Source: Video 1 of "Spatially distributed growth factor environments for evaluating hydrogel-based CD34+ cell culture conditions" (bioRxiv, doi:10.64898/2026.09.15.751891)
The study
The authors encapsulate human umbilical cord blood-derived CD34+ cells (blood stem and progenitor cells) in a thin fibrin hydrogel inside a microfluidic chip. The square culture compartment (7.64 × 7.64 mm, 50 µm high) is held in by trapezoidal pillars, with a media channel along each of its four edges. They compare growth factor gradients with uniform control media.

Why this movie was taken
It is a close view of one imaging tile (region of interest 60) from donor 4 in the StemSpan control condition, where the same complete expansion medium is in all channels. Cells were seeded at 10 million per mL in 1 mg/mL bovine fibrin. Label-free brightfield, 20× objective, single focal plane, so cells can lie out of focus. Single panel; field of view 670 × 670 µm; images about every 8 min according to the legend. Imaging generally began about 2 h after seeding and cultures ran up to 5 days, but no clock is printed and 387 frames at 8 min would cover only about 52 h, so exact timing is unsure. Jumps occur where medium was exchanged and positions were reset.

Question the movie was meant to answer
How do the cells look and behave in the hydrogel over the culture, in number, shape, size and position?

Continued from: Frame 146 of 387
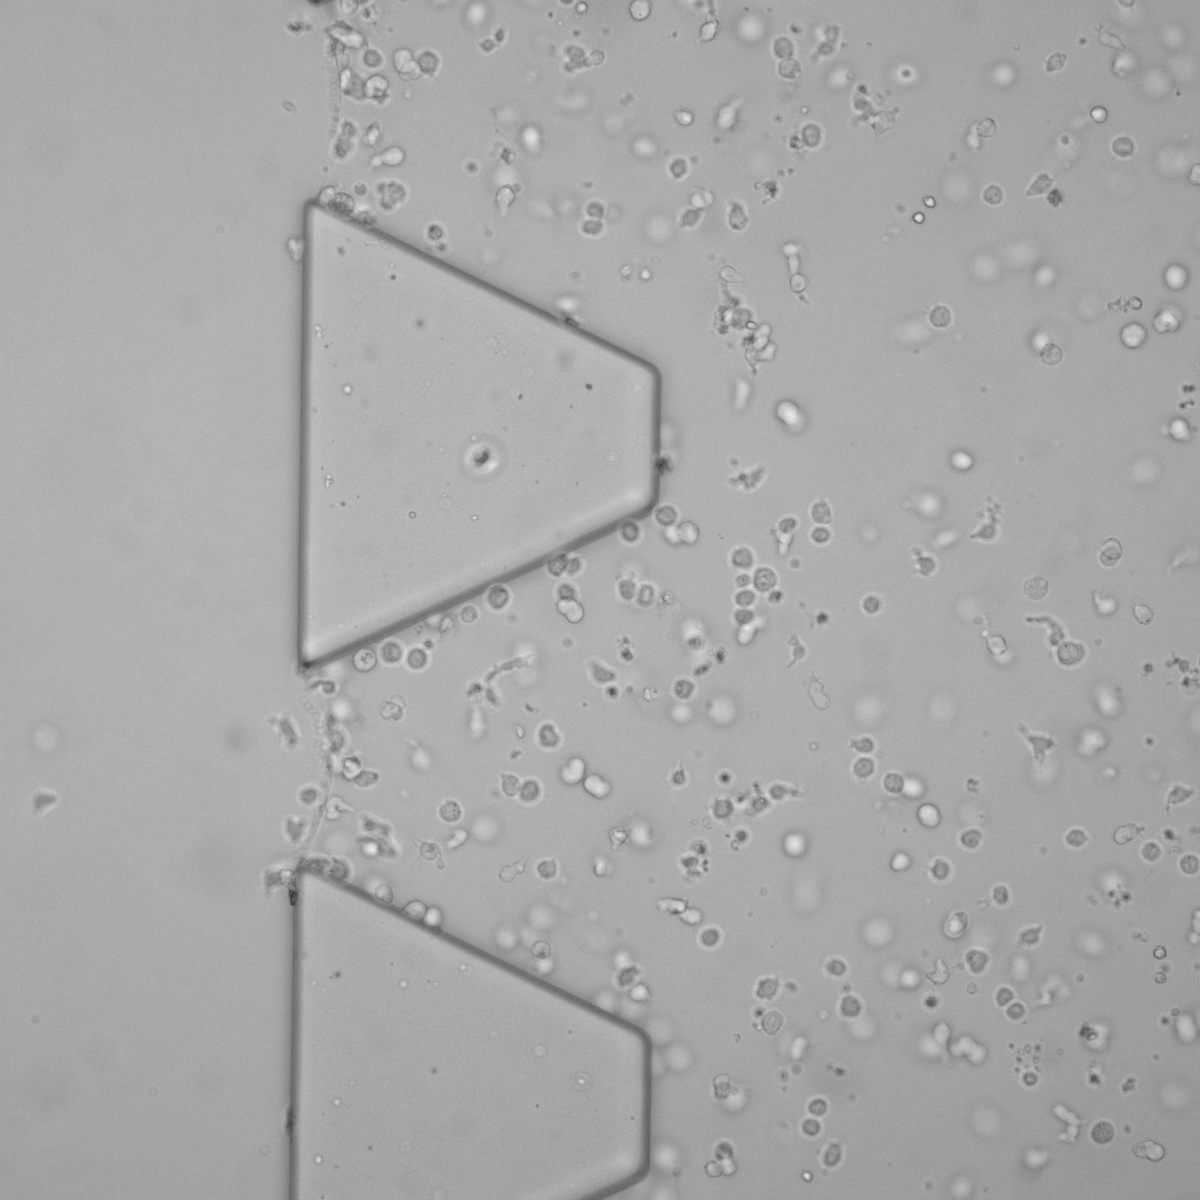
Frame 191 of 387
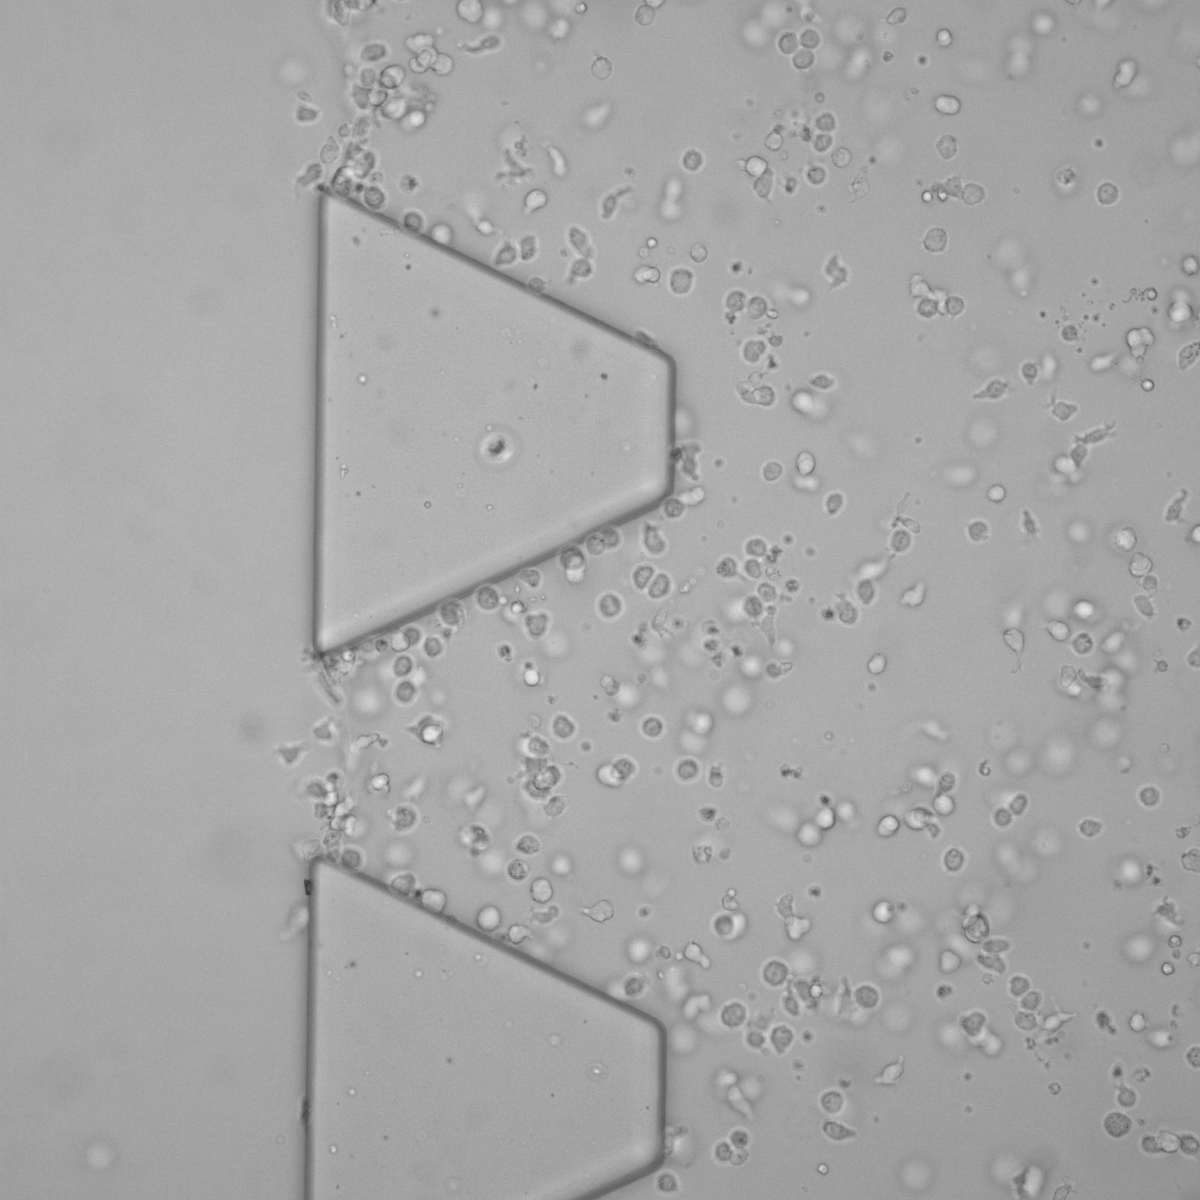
The progenitor population keeps expanding: over 45 frames, about 13 h, intact cells become more numerous, most clearly between the pillars. Division contributes directly. Between the pillars, a large cell that has long been lobed smooths and rounds at frame 176 and is two touching cells at frame 177, beside the long-held pair. One daughter turns irregular within a few frames while the other stays round, so sisters can differ at once. Inward crawling may add to the count.

Growth looks partly clonal. Below the upper pillar, another touching pair holds its place throughout, and round cells form small groups, as expected if daughters stay where they are born. A debris-rich site beyond the pillar's tip gains several intact round cells by frame 176, so nearby death does not exclude living cells; they may be arrivals or descendants of a survivor. Fragments persist there, so clearance is still poor.

Round cells also collect along the upper pillar's lower wall, especially near its outer corner around frames 176–183. The wall probably stops or guides crawlers, but local division could contribute. Thin and tailed cells remain common, so migration continues. Cells crowd the gel edge again by 191, yet few appear in the channel and none accumulate there, perhaps because they move on or return.

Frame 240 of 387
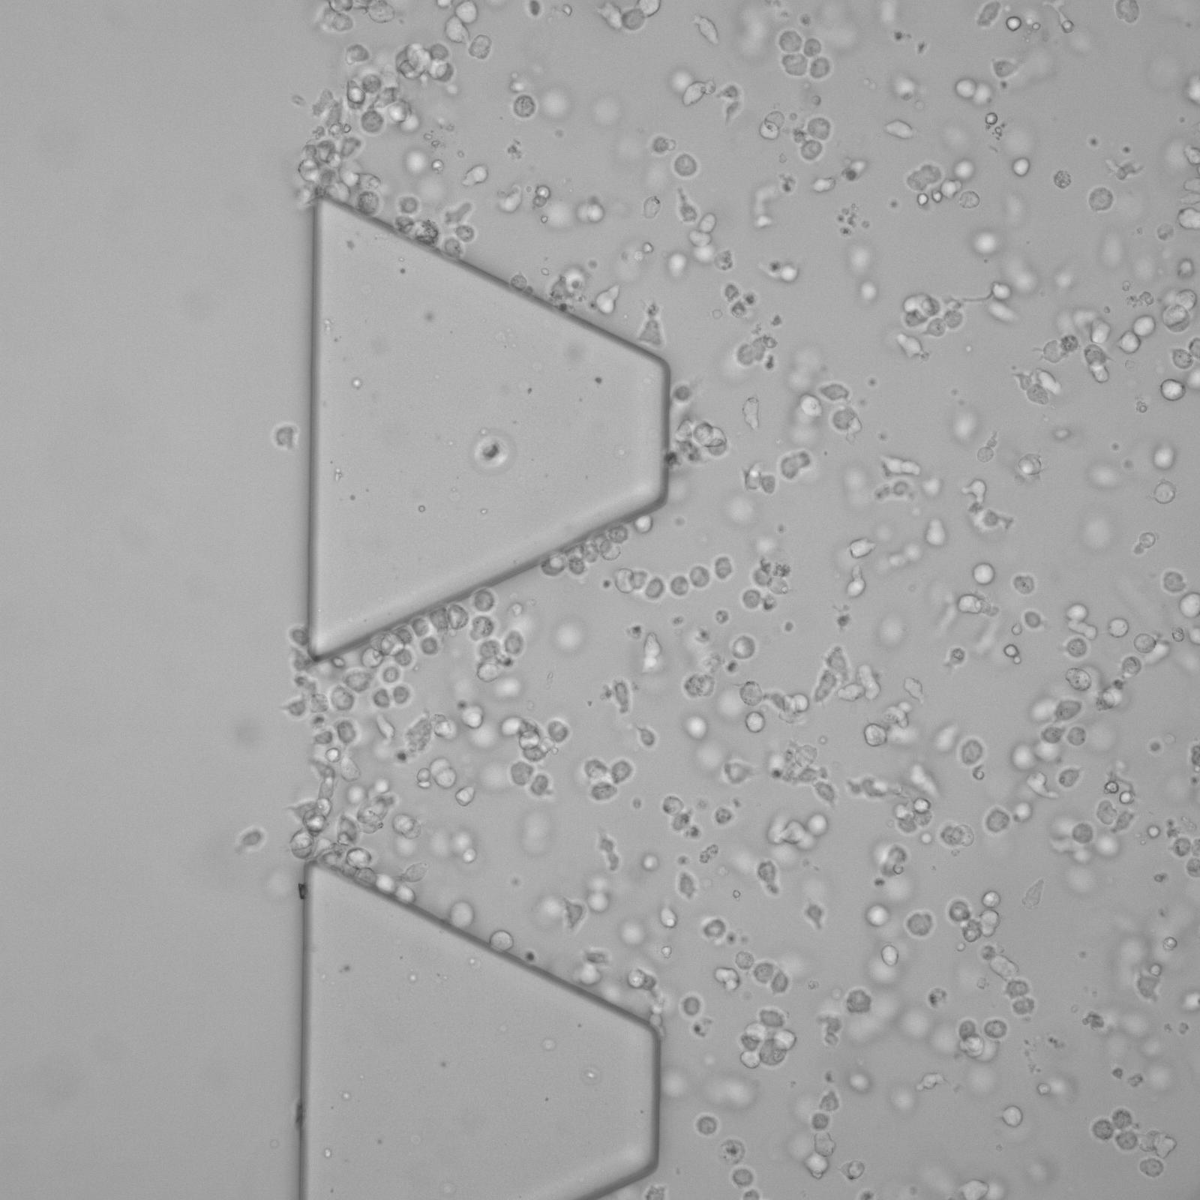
The progenitors are building small colonies by division in place. Between the pillars, a round cell shows a dark band across its middle at frame 220, as a metaphase plate would, and is two cells at 221; a neighbour, probably its sister from the split at frame 177, divides at 222. Sisters in step after about 44 frames imply a cycle near 13 h on the companion clock, between published averages of about 10 h for committed erythroid progenitors (PMC9519589) and 20–22 h for cord blood CD34+ cells (PMC5531424). The older pair beside them still has not divided.

Below the upper pillar, one member of a long-held pair divides at 198–199; newcomers then help form a loose chain of five round cells by about frame 224. Deep in the gel above that pillar's tip, a trio becomes a foursome. Fibrin or adhesion probably restrains daughters.

Round cells also fill a row along the upper pillar's lower wall, near its outer corner, from local division, arrivals or both. Thin, tailed cells show that migration continues.

The edge between the pillars partly clears by frame 199, refills and thins again, and is dense from about 224. Only two cells lie clearly in the channel, so escape stays sporadic. Dark, probably apoptotic fragments persist among living cells.

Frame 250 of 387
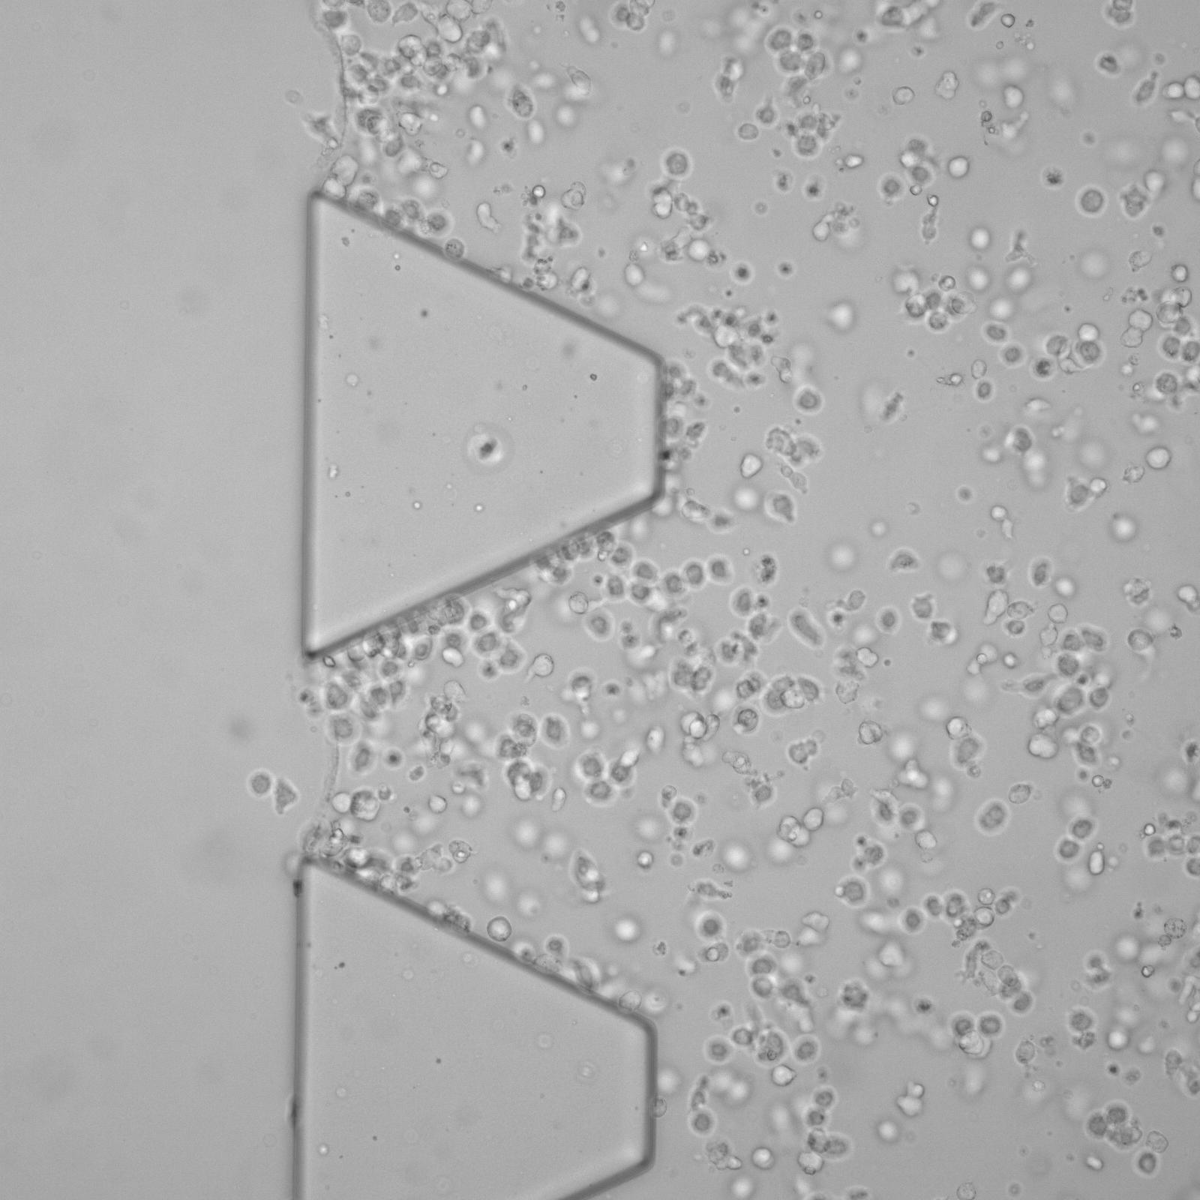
Progenitors have left the outer face of the gel abruptly, while the colonies inside stay put. Up to frame 248, cells crowd the gap between the pillars, especially at the lower pillar's outer corner. By frame 250 that fringe is mostly gone, exposing a thin, inward-curved gel edge with cells packed behind it and two in the channel.

The slight shift of the view suggests a medium exchange, as at frame 97, probably with a longer pause. Flow could have washed off loosely held cells, supporting the idea that leavers are swept away; some may instead have crawled back inside.

Deep in the gel, the foursome keeps its site. So does the five-cell chain below the upper pillar, now with extra round neighbours from division or arrival, so fibrin still anchors the colonies. Off that pillar's upper tip, a larger cluster mixes intact cells with small dark bodies, probably survivors or arrivals among apoptotic debris. Because focus also changed at the jump, the apparent rise in round cells cannot be read as a burst of division.

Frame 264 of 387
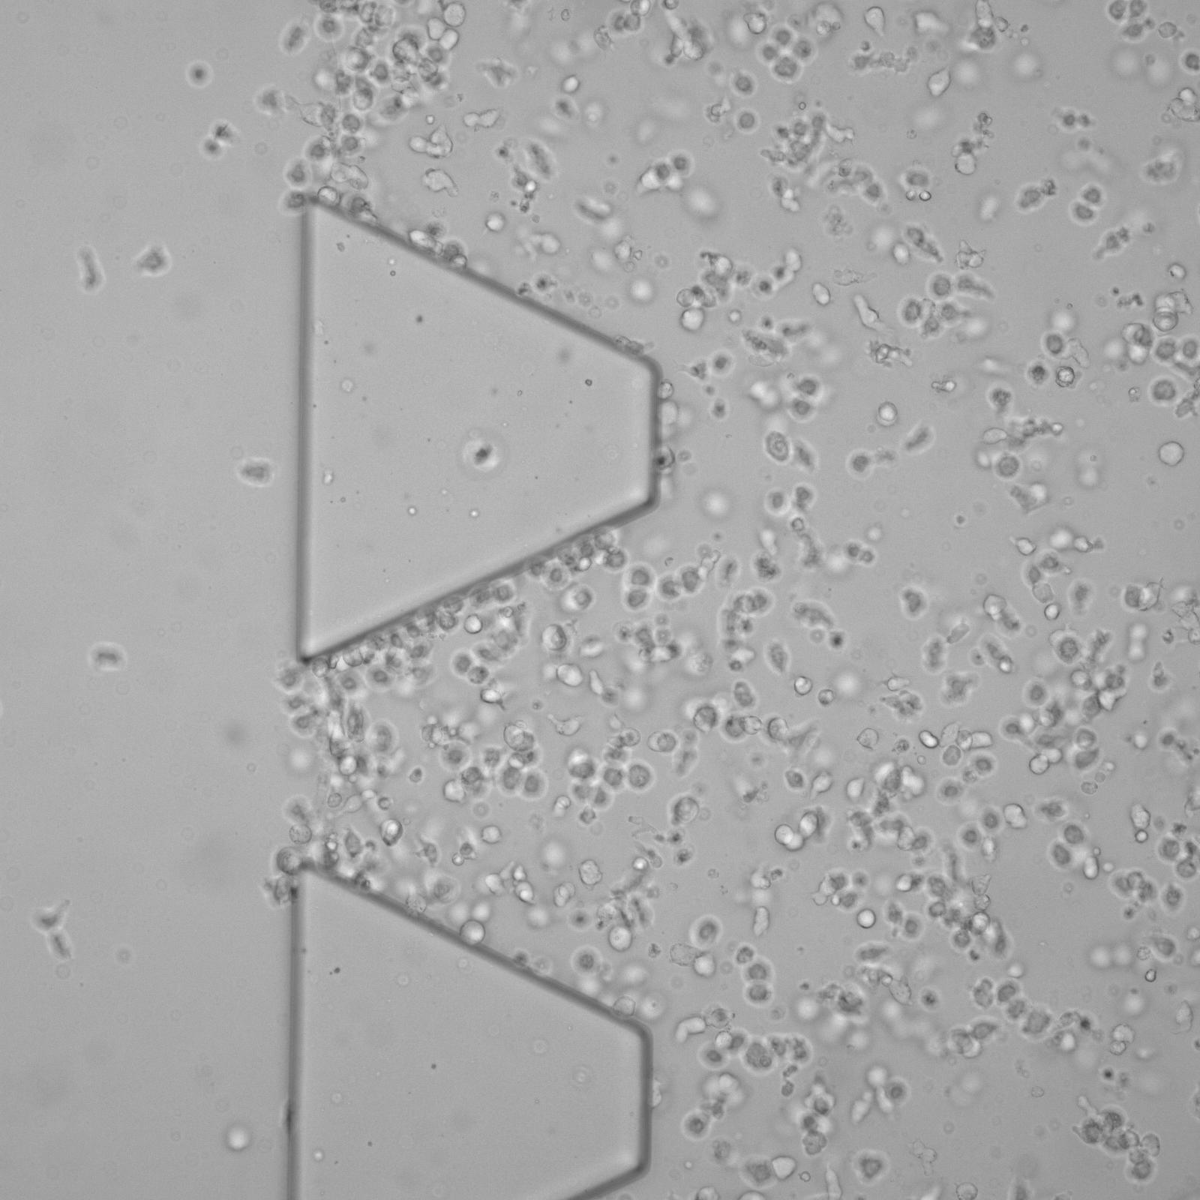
Progenitors rebuild the fringe at the gel edge within 14 frames, about 4 h, but the channel fills before that fringe is complete. Cells first pile up behind the bare rim, by about frame 255. At frames 257–258 about seven cells already lie in the channel while the rim between the pillars is still mostly bare outside, so some probably came from neighbouring gaps. Only from about 260 do cells crowd its outer side, densely by 262–263. The rim therefore slows cells before letting them through, but escape differs between gaps; no single crossing is traceable here.

By frame 264 the channel holds about eight to ten cells, some over 100 µm from the gel. Their irregular, forked or tailed shapes change every frame, which suggests that they still crawl there, probably on a channel surface. Steady removal by flow now seems less likely than occasional flushing at medium exchanges.

Inside, the deep foursome keeps its site, while round-cell groups between the pillars enlarge and partly merge, by division or arrival. The mixed cluster off the upper pillar's tip largely disperses, so it probably contained more motile cells and less fixed debris than I thought, although some may have left focus.

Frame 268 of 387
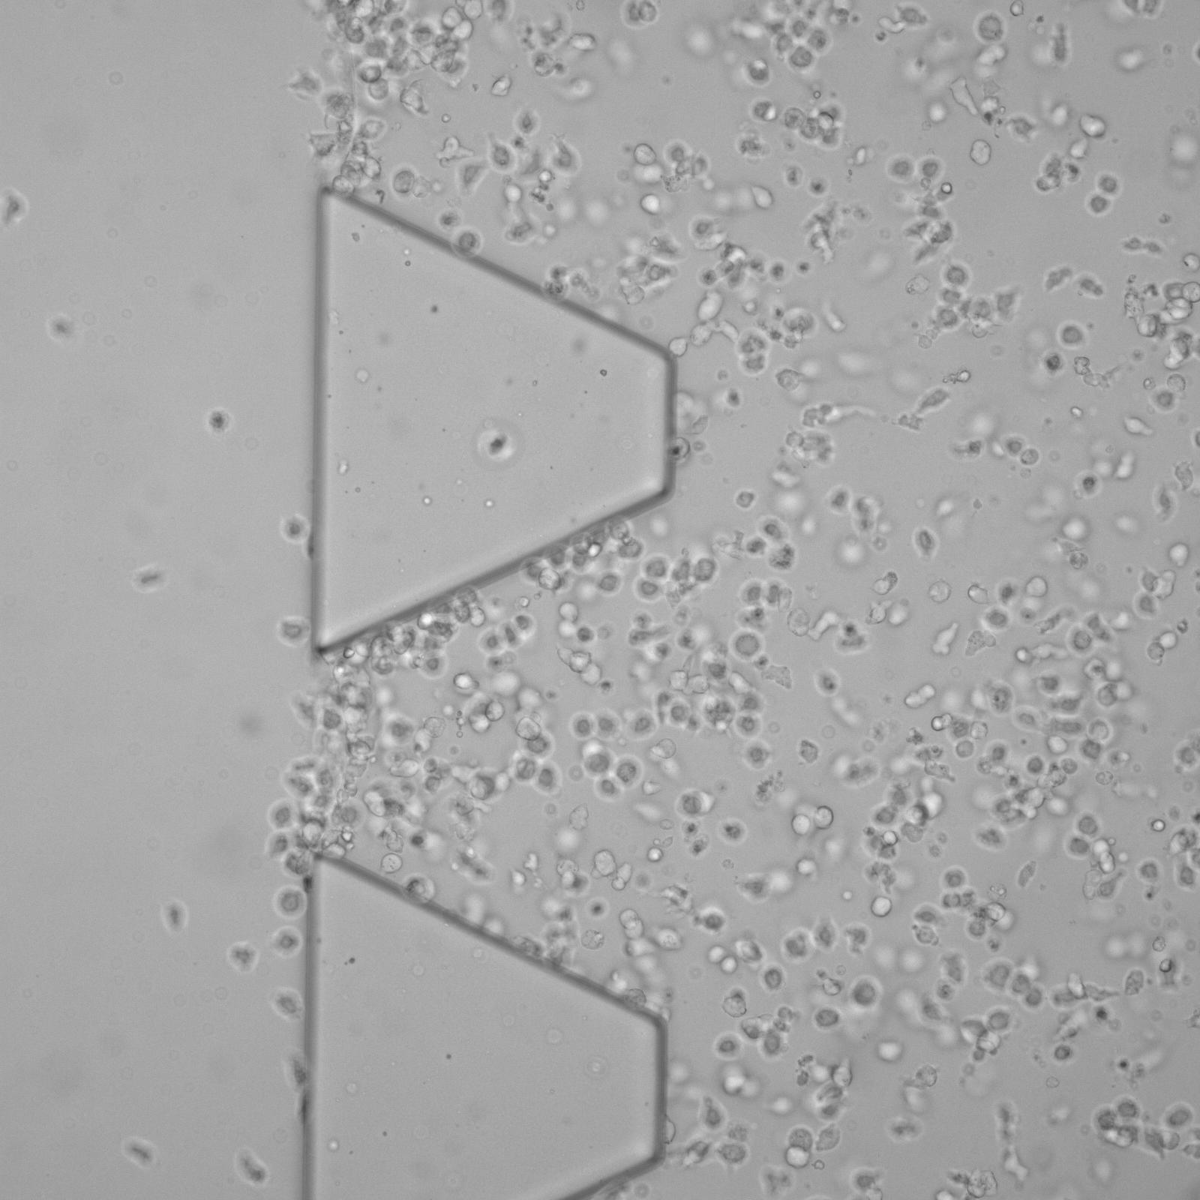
Progenitors keep spilling into the channel: cells there rise from about eight to a dozen or more over four frames, a little more than an hour. Thin, irregular cells gather at the lower pillar's outer corner at frame 267. One frame later round cells bulge outside it, and four or five line that pillar's channel-facing wall, which was bare. Some lie more than 100 µm from the corner. If they all came from there within one interval of about 18 min, they moved at roughly 6 µm/min, brisk for crawling, so gentle flow or arrival from the open channel may have helped. Their rounding could mean they relax once free of tight fibrin pores, but no crossing is traceable.

Other channel cells are spindle-shaped or irregular and change position every frame, so they still probably crawl, though drift cannot be excluded.

Inside, the deep foursome holds its site with extra neighbours. Round groups between the pillars remain recognisable and separate at 267–268, so the partial merging I noted was probably temporary crowding. No mitosis is resolved.

